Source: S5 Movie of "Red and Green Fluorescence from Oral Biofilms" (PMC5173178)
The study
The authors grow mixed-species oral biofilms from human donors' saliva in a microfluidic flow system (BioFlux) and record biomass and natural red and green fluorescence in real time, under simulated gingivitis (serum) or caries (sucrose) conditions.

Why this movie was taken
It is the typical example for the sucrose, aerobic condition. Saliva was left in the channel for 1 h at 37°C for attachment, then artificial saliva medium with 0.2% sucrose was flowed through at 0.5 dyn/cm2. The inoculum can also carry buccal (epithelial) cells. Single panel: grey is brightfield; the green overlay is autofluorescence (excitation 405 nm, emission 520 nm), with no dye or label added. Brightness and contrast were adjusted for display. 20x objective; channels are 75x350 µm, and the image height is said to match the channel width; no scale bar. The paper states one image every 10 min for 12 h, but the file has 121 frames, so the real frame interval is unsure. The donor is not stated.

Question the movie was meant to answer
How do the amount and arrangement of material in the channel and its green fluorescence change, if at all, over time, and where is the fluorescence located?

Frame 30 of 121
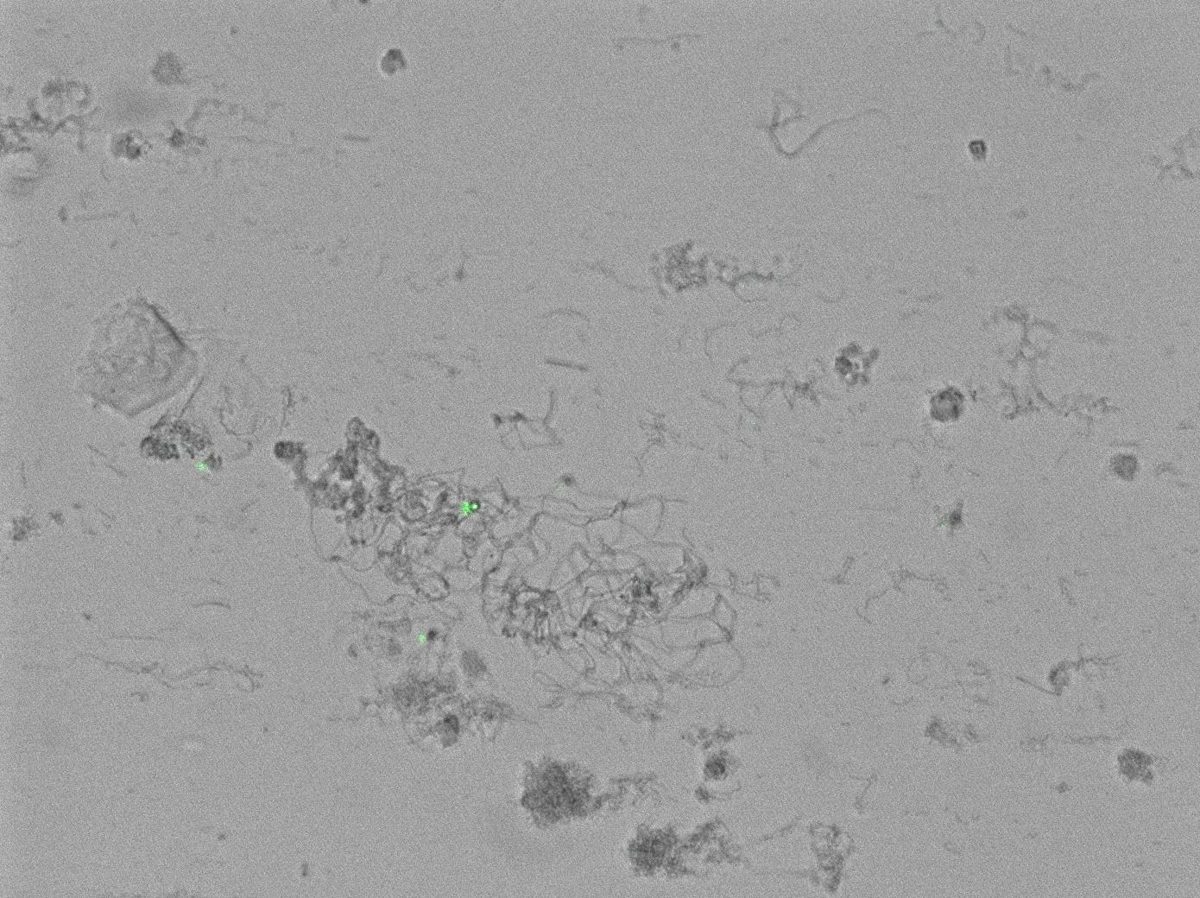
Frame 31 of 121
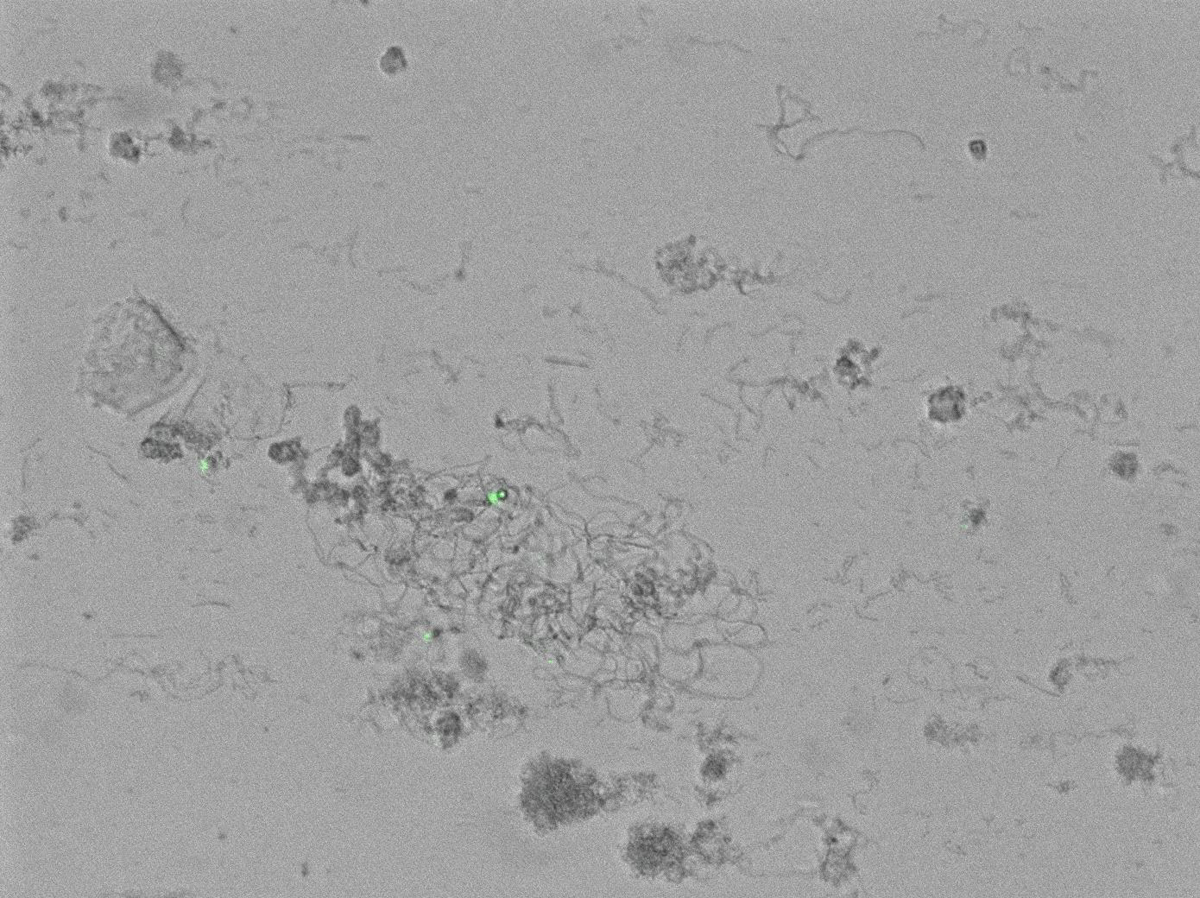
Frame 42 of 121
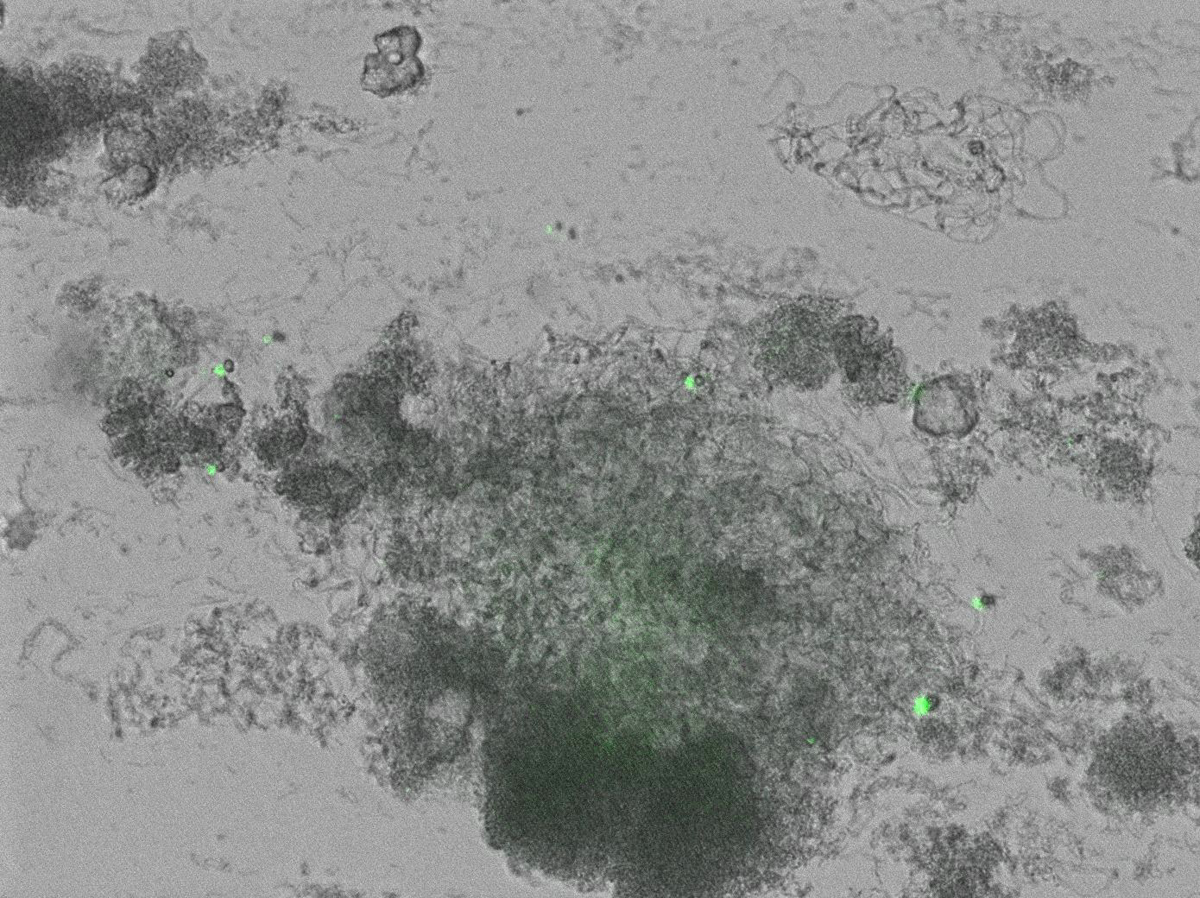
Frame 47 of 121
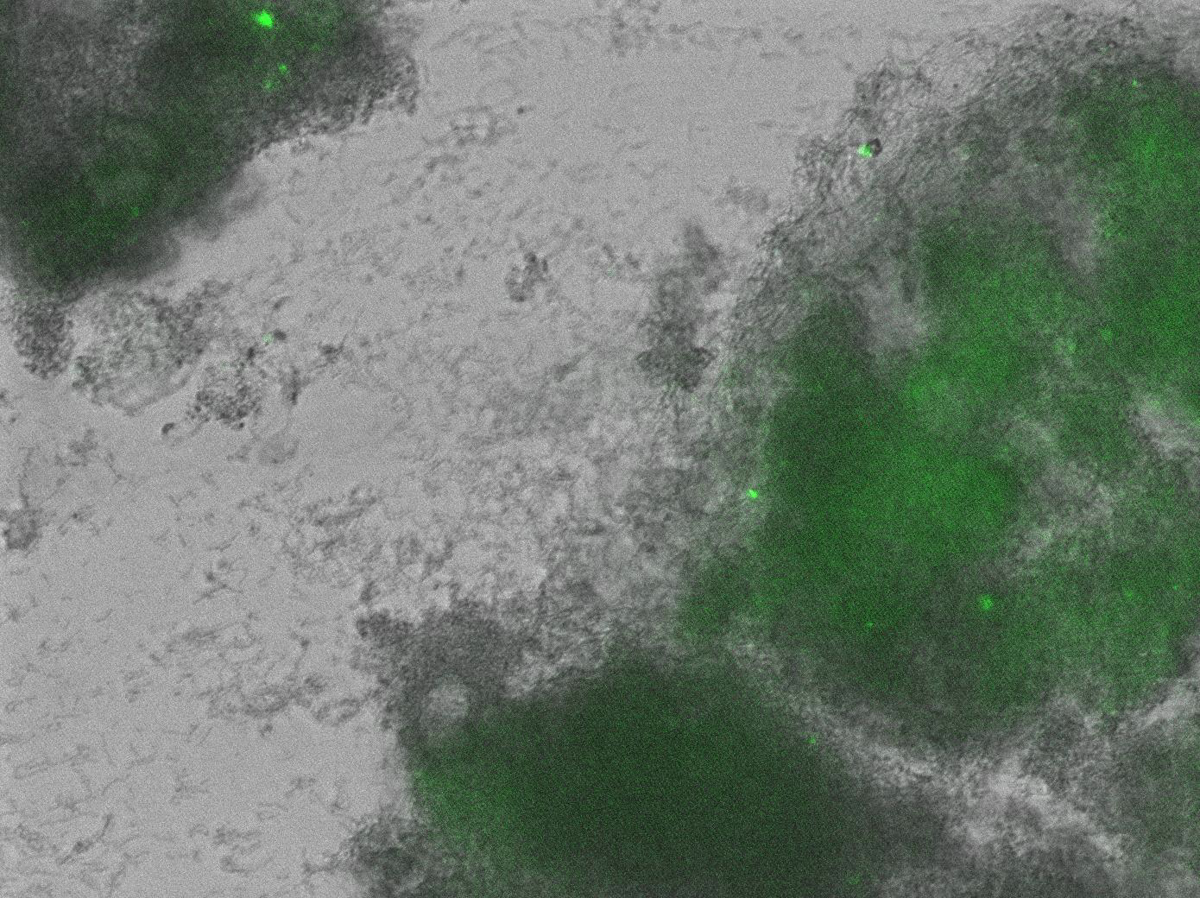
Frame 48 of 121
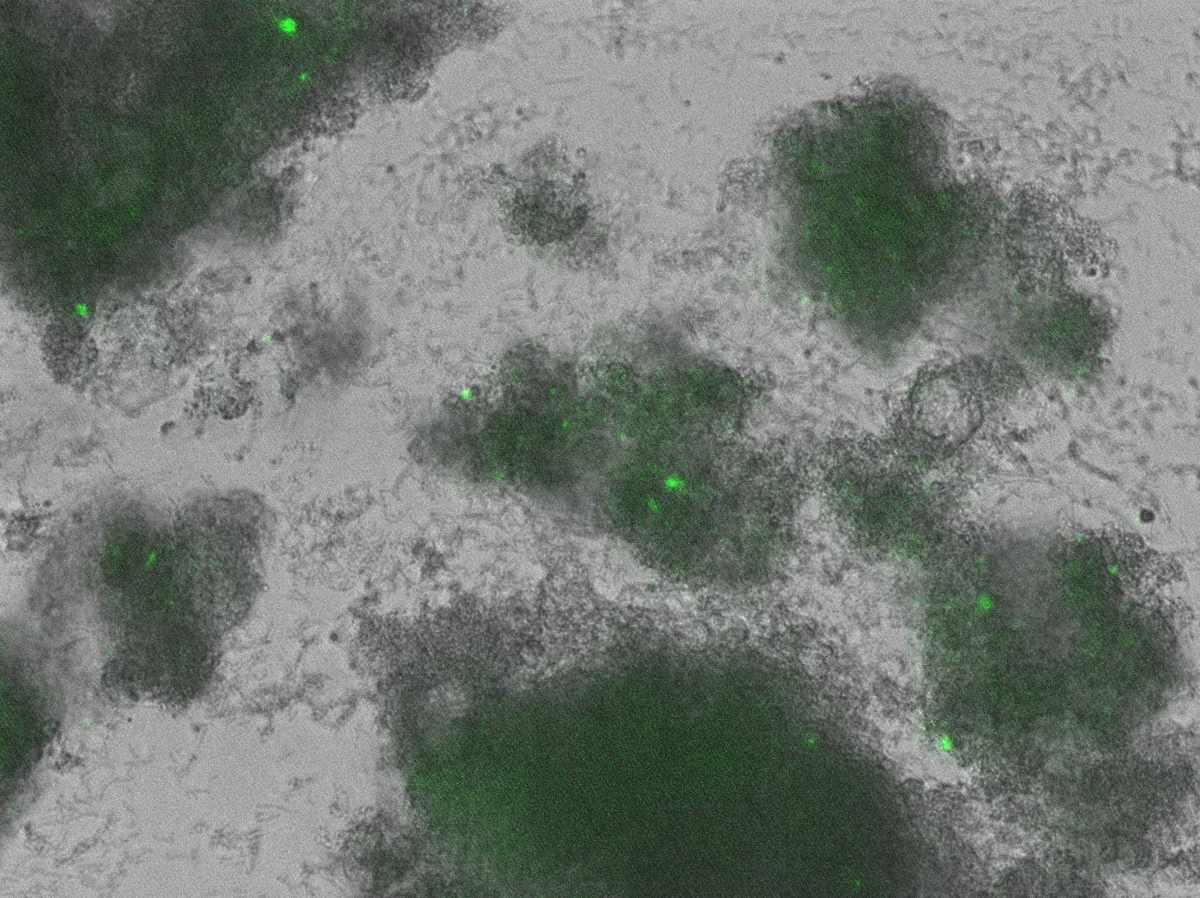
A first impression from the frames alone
A compact founder microcolony becomes a pale-centred ring that outlasts every sloughing event. The notes use the ring as a landmark but never explain its origin. A small fixed clump sits at that place by frames 21-28. By frames 35-45 it is a sharply outlined body with a paler interior. From frame 48, whenever it is exposed, it is a ring, about 35-40 µm across if the image height is 350 µm, and it stays in place to frame 121 with little diffuse green. The lower colony's pore (frames 42-47) also lies about where a compact clump stood, and a clump near the upper wall looks pale-centred at frames 38-45. One colony type may therefore form a clear or hollow core with a tough rim. Guesses are a glucan-rich, cell-poor centre, cell loss from the centre, or a central cap torn off with the overlying biomass. A dome acting as a lens could also give a pale centre, though less easily once only a low ring remains.

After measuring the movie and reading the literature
A few plaque colonies clear as they grow
In one sugar-fed film grown from saliva, a small minority of compact colonies became clear-centred with a dark edge while most neighbours darkened, and one was still in the same place each time the surrounding film tore away.

What fills the clear centres cannot be decided here: there is no focus series, stain or species probe.

What is seen is real but narrow. Most compact colonies in this sucrose-fed saliva film block more light as they thicken. At frame 34, 2 of 14 compact objects are instead clearly paler inside than at the edge. One is the ring the first reader noticed. It starts as a 3 um speck at frame 17 and grows in place to about 20 um by frame 34. From frame 24 to 34 its middle lightens from 0.71 to 0.86 of background and its rim darkens. The upper-wall clump does likewise, while 4 of 4 grainy controls end darker. Two more pale bodies, the lower-colony pore and an upper-left lobe, are seen by eye.

Clearing comes about ten frames before the first large tearing at frame 47, so a torn cap or late cell escape did not start it. The ring is at the same place in 6 of 6 well-exposed later frames up to 64. Its identity while covered is inferred. From frame 66 the field hardly changes, so the long tail proves little. The late thick ring is partly a grainy collar.

Several measurements cut the claim down. Against 60 random places (maximum 0.15), ring contrast is 0.22 and the upper-left lobe 0.18, but the lower pore is marginal at 0.16 and the upper clump falls inside at 0.12. The lower pore and upper-left lobe darken in absolute terms as cover thickens. Two controls brightened a little before darkening. The ring core's green is slightly above equally bright places, so it is not specially dim. The detector also flags loose clusters and passing particles in other movies, so absence there is by eye only. "One colony type" is thus a fair guess, not shown.

I favour a smooth, evenly packed, perhaps polysaccharide-rich colony that bends light at its edge. A cell-poor core is possible; a lens effect alone is less likely, since equal-sized neighbours darken.

S6 is the same field, so there is no independent repeat in the two other fields. The paper's text is silent; its growth curves cannot show a colony; Fig 2B shows one small unremarked ring at 6 and 12 h in anaerobic sucrose. The nearest paper opened describes cell-filled S. mutans cores wrapped by other streptococci. What remains is a label-free record of clearing, and of one body reappearing in place, in one field.

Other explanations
1. Cell-poor core filled with glucan or fluid: for, sucrose medium, ring core at 0.86 of background; against, core textured and its green not below equally bright places. About 25%; not separable here from the best explanation without a stain.
2. Lens/focus effect alone over an ordinary cell-filled colony: for, bright lobe centres and a fixed focal plane; against, ordinary colonies of the same size and frames darken (4 of 4 controls). About 10%. Dim core fluorescence does not decide it, because it only follows brightness.
3. Centre emptied by late dispersal, or a cap torn off: against, clearing by frames 31-36, tearing from 47. About 2% for the onset.
4. Bubble, drop or epithelial cell: against, grows from a 3 um speck, lobed and textured. Under 1%.
5. Replacement by a later arrival: against, same centre and near-equal diameter at frames 46 and 48; hidden frames are inferred. About 2%.

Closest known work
Nearest opened: PMC7275741 (passages): rotund plaque with a dense S. mutans core in glucan, wrapped by a shell of other streptococci. Same: compact core, other bacteria outside, glucan setting. Differs: core is cell-filled and identified by probes. Left as new: label-free growth record of clearing from a founder and same-place reappearance after tearing, in 1 field.
PMC3320608 (passages): EPS-enmeshed cell core supports microcolonies in a mixed oral biofilm; no clear ring.
PMC8481357 (passages): moving Flavobacterium johnsoniae spheres with lectin-positive EPS cores; here fixed, no stain, species unknown.
PMC10746223 (abstract only): central voids left by dispersion in Pseudomonas; here onset is during early growth.
PMC7070081, PMC13101519 (abstract only): S. mutans colonies and EPS in sucrose; whether they show clear colonies was not checked.

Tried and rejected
Specific lack of core green: rejected (6.2 against 4.4 matched). S6 as a replicate: rejected, same field. Frames 66-121 as persistence evidence: discounted. Merged segmentations from frame 35 on: discarded. S1 ringed bodies as the same thing: not accepted, arrived with a mass and have green centres. Whole-field detector as proof of absence elsewhere: rejected, it flags loose clusters and particles. Earlier claim of "at least four" as measured: narrowed to 2 that lighten by measurement plus 2 by eye. First combined script ran out of memory, rerun as a check.

